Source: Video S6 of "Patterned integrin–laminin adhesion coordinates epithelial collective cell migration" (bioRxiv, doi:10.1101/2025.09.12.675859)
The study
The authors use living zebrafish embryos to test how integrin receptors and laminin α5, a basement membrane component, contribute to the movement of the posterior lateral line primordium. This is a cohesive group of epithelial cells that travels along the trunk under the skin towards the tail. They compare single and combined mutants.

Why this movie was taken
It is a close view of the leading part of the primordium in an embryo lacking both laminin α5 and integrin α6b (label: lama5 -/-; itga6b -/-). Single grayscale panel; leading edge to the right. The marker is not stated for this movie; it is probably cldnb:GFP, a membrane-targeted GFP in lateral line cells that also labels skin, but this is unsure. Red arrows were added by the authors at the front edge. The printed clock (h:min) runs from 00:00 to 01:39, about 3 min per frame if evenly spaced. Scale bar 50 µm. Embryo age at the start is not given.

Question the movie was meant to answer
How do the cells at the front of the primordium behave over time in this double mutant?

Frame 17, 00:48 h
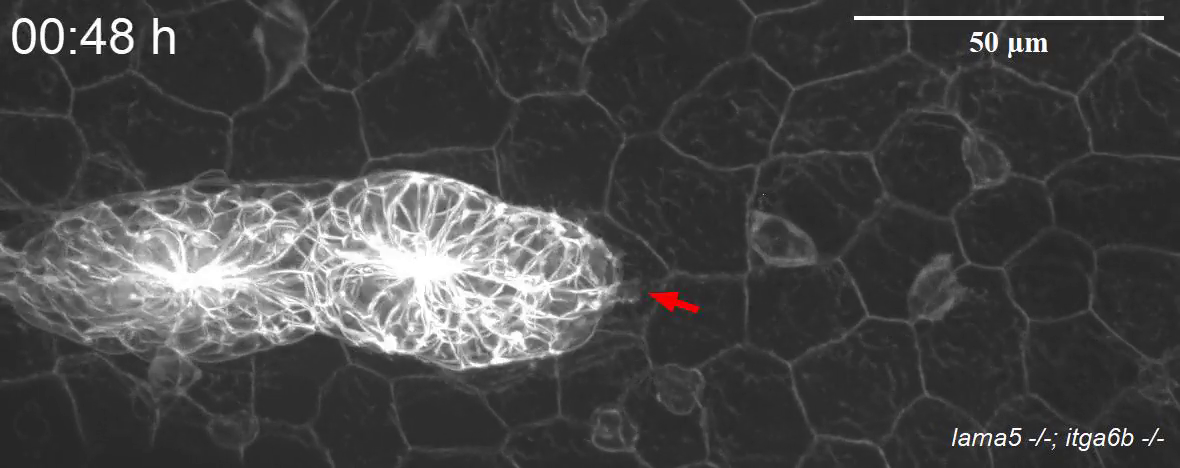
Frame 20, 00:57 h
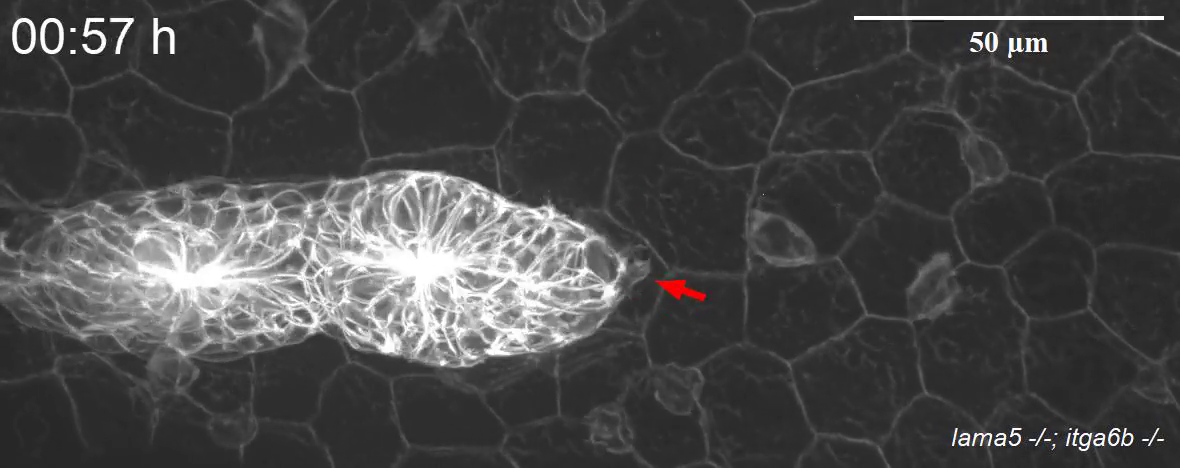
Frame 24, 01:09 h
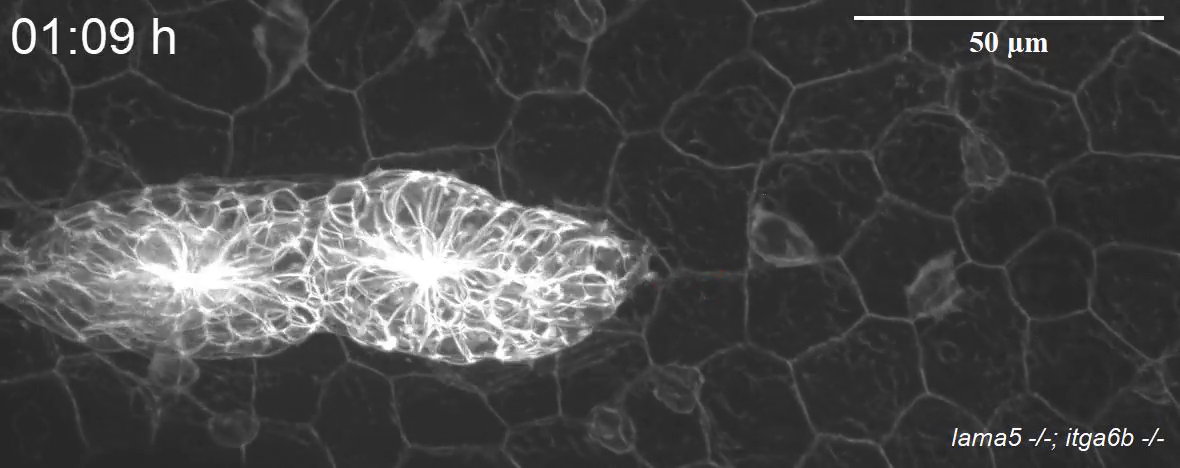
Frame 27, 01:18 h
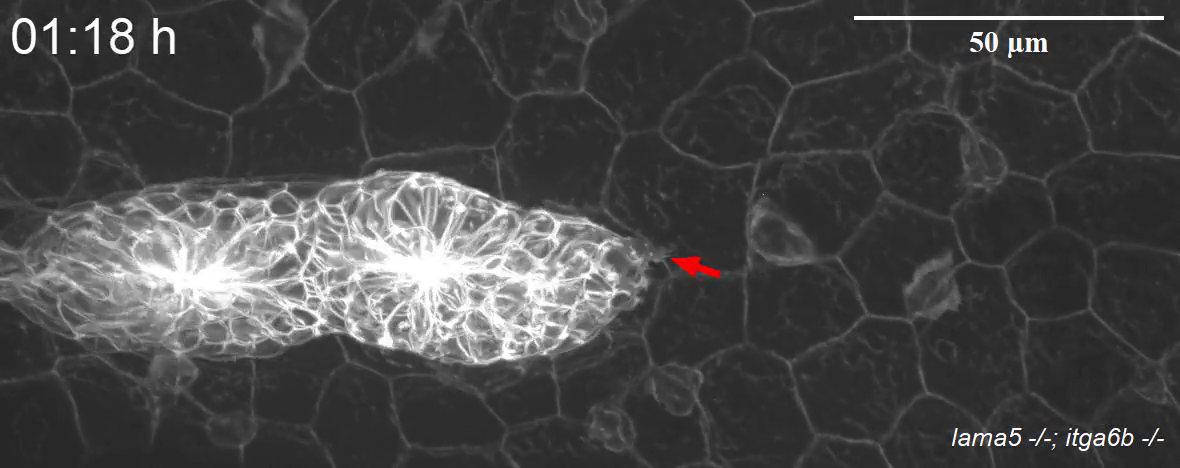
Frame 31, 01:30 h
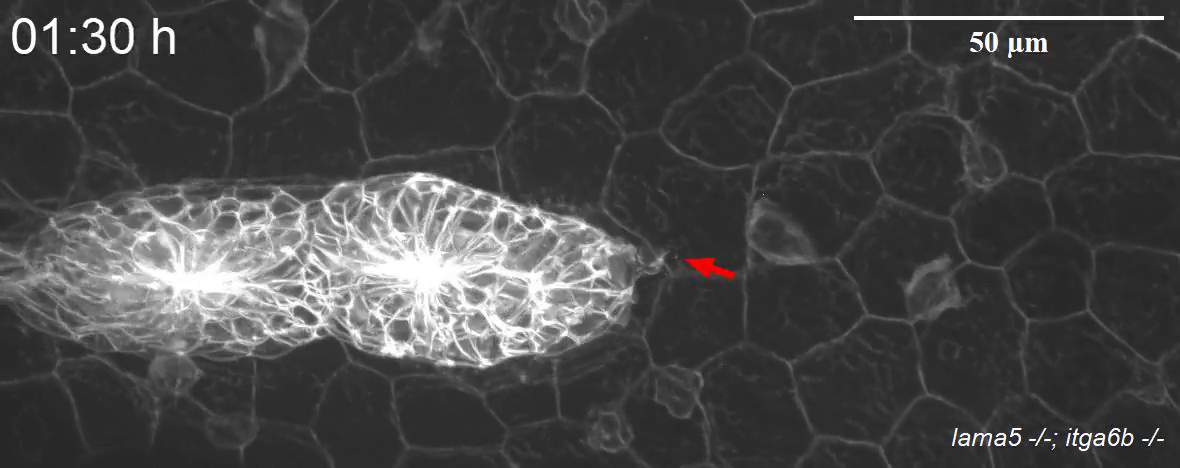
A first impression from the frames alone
The front lengthens and tapers while both rosette centres stay fixed. Frames: the blunt front becomes a cone and the foremost cell outlines end several µm farther tailward, mostly after 00:48, while both rosette centres hold within about 1–2 µm against the skin borders. Inference: leading cells may keep enough traction to move or rearrange themselves but not to drag the apically constricted cells behind, so the failure may be partly a mismatch between front pull and load. In other work, double-mutant fronts become rounder and blunter with time, so local re-tapering during a stall is unexpected. Cell rearrangement or flattening without traction could give the same shape.

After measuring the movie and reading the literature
Stalled primordium's front lengthens while rosettes stay put
In one stalled double-mutant fish embryo, the front of the migrating lateral line tissue crept about 5-8 micrometres forward over 100 minutes while the two cell rosettes behind it barely moved, but front-length gains of this size are common in moving mutants and no force was measured.

The cause of this movement cannot be tested here: there is no ablation, force or depth record, and no second stalled embryo. What follows is one event in one embryo.

The lateral line primordium of lama5;itga6b double mutants slows and stalls. The question was whether its front lengthens while the rosettes behind it stay still, and whether that shows a front that pulls but cannot drag its load.

The movement is real. After removing 1.1 µm of drift against the skin, both rosette centres stay within about 0.6 µm over 99 min, while the tissue tip advances 4.7-8.2 µm depending on threshold. Front length grows 5.2-8.7 µm against scatter of about 1 µm. Near the tip, 15 of 20 reliably tracked membrane patches move more than 1.5 µm tailward after 00:48, median 3.6 µm, against 0 of 14 before. Two facts soften the first reading: patches around the front rosette themselves creep about 0.9 µm, and the taper is modest once width is normalised, clear only at the lowest threshold.

The meaning is less certain. The claim that re-tapering is unexpected does not hold. In Movie S7, another double mutant, the front alternates between blunt, pointed and split. Gains of at least 4.7 µm in 100 min occur in 21 of 80 windows of S7 and 25 of 73 of S5. The authors' double-mutant roundness curve also falls late. The event may therefore be a common excursion in a tissue too slow for rosettes to follow.

Other measurements go against that reading. In S7 and S5 the rosettes always advance, by at least 16 µm per window, so neither film tests a stall. In the slowest part of S5 only 4 of 23 windows reach 4.7 µm, with a median change of zero. The S5 double-mutant front varies little, and sibling fronts vary too.

Pull, squeeze and flattening cannot be separated in a projection. The front gains 12-14% of area, tissue behind the front rosette loses 6-7%, and the total gains 4-5%, which fits a mixture.

The preprint uses this movie only to show that protrusions persist, and argues that the leading region fails to extend. Figures S5, S6 and 7 show no such time course. The published version adds an actin peak shifted into the leading region. The nearest known result is that the primordium stretches when trailing cells slow first (PMC12190344).

Verdict: a confirmed, small, single-embryo movement of a known kind. What is left as new is its occurrence with nearly stationary rosettes in this mutant. Severing the tissue ahead of the rosette, or 3D tracking in several stalled embryos, would decide the cause.

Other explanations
1. Front pull too weak to drag the apically constricted load (first reader), about 15%. For: displacement rises from rosette (median 0.9 µm) to tip (3.6 µm), as a tethered stretch would; the published version reports the actin peak shifted into the leading region. Against: the gradient is kinematic only; tissue behind the rosette loses 6-7% of its area, and pushing, squeezing or flow would fit too. Needs ablation; not testable here.

2. Forward flow by rear push or lateral squeezing, about 10%. For: area behind the front rosette falls and maximum width falls about 2-3 µm; the authors favour rear pushing. Against: rear rosette moves only about 0.5 µm and the rosettes do not close up.

3. Flattening, or cells moving in depth, seen in projection, about 10% as the whole cause, likely a part. For: total projected area rises 4-5%; invadopodia-like protrusions are described in this genotype; stacks are generally shown as maximum projections. Against: 15 of 20 tip patches travel tailward; skin signal is stable. Needs z-stacks; not available.

4. Drift or segmentation artefact, under 3%: skin registration, three thresholds and the synthetic stretch argue against it.

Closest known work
Nearest in kind: PMC12190344 (opened in part; Mukherjee et al. preprint, published as PMC13405218, not opened). Slowing trailing cells (PP1) while leading cells keep moving stretches the primordium and splits rosettes; slowing leading cells compresses it and fuses rosettes. Same: length set by the speed difference between front and rear. Differs: drug or chemokine perturbation, whole tissue.

Same mutants: PMC13286361 (opened in part; published version of the source). Retained protrusions, rounding, stall, actin peak shifted into the leading region, invadopodia-like protrusions. Differs: passages read describe failed leading-region extension, not re-lengthening.

PMC7688310 (opened in part): leading cells of a stationary, skinned primordium become stretched as skin heals over them, before migration resumes. Differs: skin removal, followed by recovery.

Leading-region elongation after Cxcr7 or Fgf disruption and the rear-traction work (Yamaguchi et al. 2022) are known only as cited in the source.

Left as new: one instance (1 embryo) of front lengthening with nearly stationary rosettes in a lama5;itga6b mutant.

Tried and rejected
Drift: present (1.1 µm), opposite in sign to the advance, removed. Protrusion-only advance: opening the mask leaves +5 to +8 µm, though a broad lamella could survive it; the patch counts are the stronger evidence. Bleaching or repeated frames: none. First S7 front-length pick jumped between rosettes; replaced by continuity tracking, which expects about 4 µm per frame of forward motion, could favour moving rosettes and may still mislink. First S5 shape measure caught labels, redone with labels masked; S5 scale (0.85 µm/px) is my estimate. The late S5 double-mutant windows, the slowest, have a median front change of 0.0 µm and only 4 of 23 reach 4.7 µm, so slowing alone does not predict lengthening.

